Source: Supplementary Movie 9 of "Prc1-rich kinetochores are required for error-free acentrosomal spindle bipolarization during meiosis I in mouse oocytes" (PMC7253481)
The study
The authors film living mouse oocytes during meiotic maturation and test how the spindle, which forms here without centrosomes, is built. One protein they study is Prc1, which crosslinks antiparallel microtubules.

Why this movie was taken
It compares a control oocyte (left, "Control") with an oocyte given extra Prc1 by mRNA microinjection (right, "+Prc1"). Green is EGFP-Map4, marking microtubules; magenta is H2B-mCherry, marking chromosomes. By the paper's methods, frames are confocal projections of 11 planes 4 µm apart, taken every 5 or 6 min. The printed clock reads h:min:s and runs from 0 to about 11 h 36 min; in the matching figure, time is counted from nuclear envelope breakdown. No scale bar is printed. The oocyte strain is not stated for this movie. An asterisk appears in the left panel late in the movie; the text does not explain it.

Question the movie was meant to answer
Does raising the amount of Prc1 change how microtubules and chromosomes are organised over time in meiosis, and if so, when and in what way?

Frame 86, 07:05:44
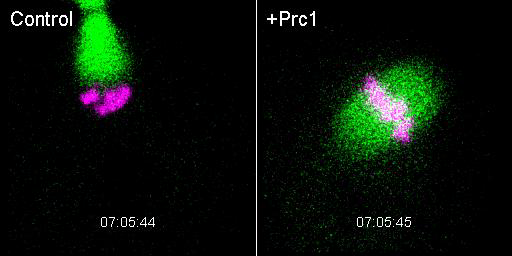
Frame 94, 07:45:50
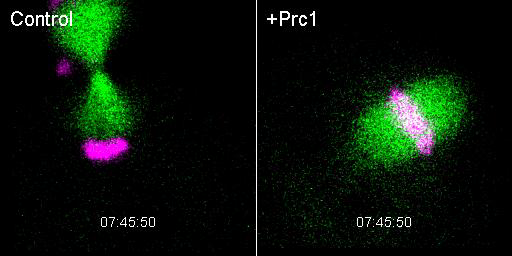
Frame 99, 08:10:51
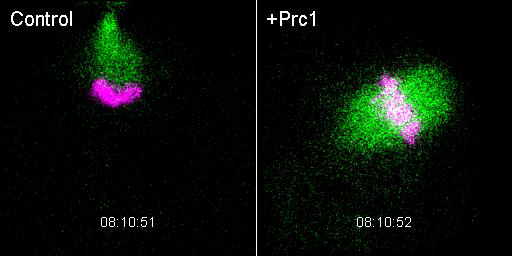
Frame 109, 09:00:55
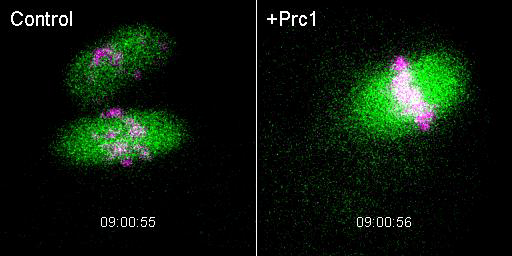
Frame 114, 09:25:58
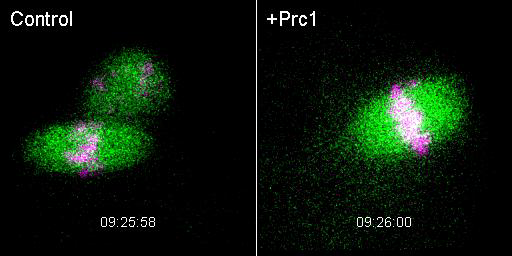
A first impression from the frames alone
The meiosis II spindle forms on the midzone side, with its long axis along the chromatin bar. Seen: anaphase Map4 lies almost entirely on the midzone side of the chromosomes. At 8 h 35 min the new oval lies on that same side, with chromosomes along its outer edge and a fading tuft from the old bundle. Its long axis parallels the chromatin bar and crosses the old anaphase axis, and the chromosomes then regroup transversely. Inference: central-spindle microtubules may be recycled, and the bar's shape may template the second axis, which would explain the missing ball stage.

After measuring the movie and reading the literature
Second egg spindle grows around the chromosome bar
In all three control mouse eggs that could be followed into the second division, microtubules of the new spindle built up around the leftover bar of chromosomes, at first slightly towards the old spindle, but whether the old microtubules are reused is untested.

What cannot be decided comes first. No microtubule was marked, no cortex is visible beside the control spindles, and only projections are available. Whether midzone microtubules are recycled, or the chromatin bar sets the second axis, is therefore untested.

What is seen is clear. In three of three control oocytes that pass from the first to the second division (main, Movies 1 and 6), telophase Map4 lies on the midzone side of the retained chromosomes, and the new spindle starts slightly to that side. Metaphase plates measured the same way are symmetrical. In the main movie the peak sits about 4-20 px to the midzone side at frame 104 and is centred by 106. The bar is at 7 degrees, the independently segmented spindle at 6-13, and the old axis at about 90-100. That independent angle exists for one oocyte of three; the other two look parallel by eye. Chromosomes then regroup across the new spindle.

The likeliest cause is assembly around chromatin next to old polymer that is still fading. Near-chromatin Map4 rises about tenfold and on both sides in the main movie. In Movie 6 the old bundle stands as a separate arm across the new oval. But a dip between old and new signal is found in one oocyte of three, and is shallow; in the other two the profile is smooth, so conversion of old microtubules remains possible.

Templating is equally open. Bar and Map4 lengthen together in two of three; in Movie 1 the bar lengthens from 49 to 60 px before Map4 reaches the chromatin, although it also turns in projection. One Ndc80-deleted oocyte, without a bar, shows a rounded mass before an elongated one, yet such oocytes do become bipolar. A disc seen edge-on looks parallel to any axis in its plane. In Movies 1 and 6 the spindle later turns, and the polar-body set of Movie 6 does not fit the midzone-side pattern.

The nearest paper opened, PMC6680117, tracked mouse chromosomes spreading poleward and returning without a ring. That accounts for the stretched bar and the regrouping. The source paper reports and plots rapid second-division bipolarity (Figs 1 and 6) and explains it by cytoplasm with raised Prc1; side, axis and tuft were not found in what was read. Fig. 3 was not opened.

What is left as new is a small geometric description in three control oocytes. Marked telophase polymer and 3D angles against the cortex in many eggs would test the cause.

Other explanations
(1) Midzone polymer is recycled as the main source: about 20%. For: offset in 3 of 3; smooth profile in 2 of 3. Against: separate tuft in Movie 6, added signal, former-pole side filling. Needs marked polymer. (2) Bar templates the axis: about 20%. For: bar and spindle agree within about 10 deg in main; bar lengthens first in Movie 1; in the one Ndc80-deleted oocyte of Movie 3, with scattered chromosomes and no bar, the Map4 mass looks rounded at about 0:55-2:10 after the movie's zero and is clearly elongated by 2:35. Against: bar and Map4 are simultaneous in 2 of 3; Ndc80-deleted oocytes do form bipolar MII spindles; a disc seen edge-on looks parallel to any axis in its plane. (3) Cortex or division geometry sets the axis: compatible with (2); established knowledge that the MII spindle lies along the cortex; not testable here. (4) Rotation of a ready-made spindle: no oval along the old axis is seen first in 3 of 3, but the spindle does turn later in Movies 1 and 6, so the initial axis is not the final one. (5) Projection or tracking artefact: unlikely as the side repeats 3 of 3, but depth is unresolved. The missing ball stage is explained in the paper by MII cytoplasm with raised Prc1.

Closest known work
PMC6680117 (opened), nearest: live mouse oocytes from anaphase I to metaphase II; same compact interkinesis chromatin, parallel poleward movement and return to the equator without a ring. Left as new: only the brief midzone-side offset of Map4 and its axis against the old spindle, as description. PMC7253481 (source, opened): same rapid bipolarity, no geometry found. PMC2556383 (opened): TPX2 rises to MII, and Ran disturbance blocks MII but not MI spindle formation; no midzone fate in passages read. PMC10886677 and PMC8448345: seen in search, not opened.

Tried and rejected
Map4 angle in a window fixed to the bar: rejected as proof of alignment, since it returned the bar angle even with almost no signal near chromatin. Whole-mass sums at frames 88-98 and from 110: rejected, halves merge or touch the edge. Chromatin fits at frames 105 and 107 of a check caught fragments. Movie 1 angles after frame 113: not used, sets overlap. Polar-body sets: not used as independent cases; in Movie 6 that set shows chromatin on the inner edge with Map4 outside it at frames 200-205, which does not fit a midzone-side rule, but the polar body turns. My earlier claim that bar and Map4 lengthen together in all three was wrong: 2 of 3.

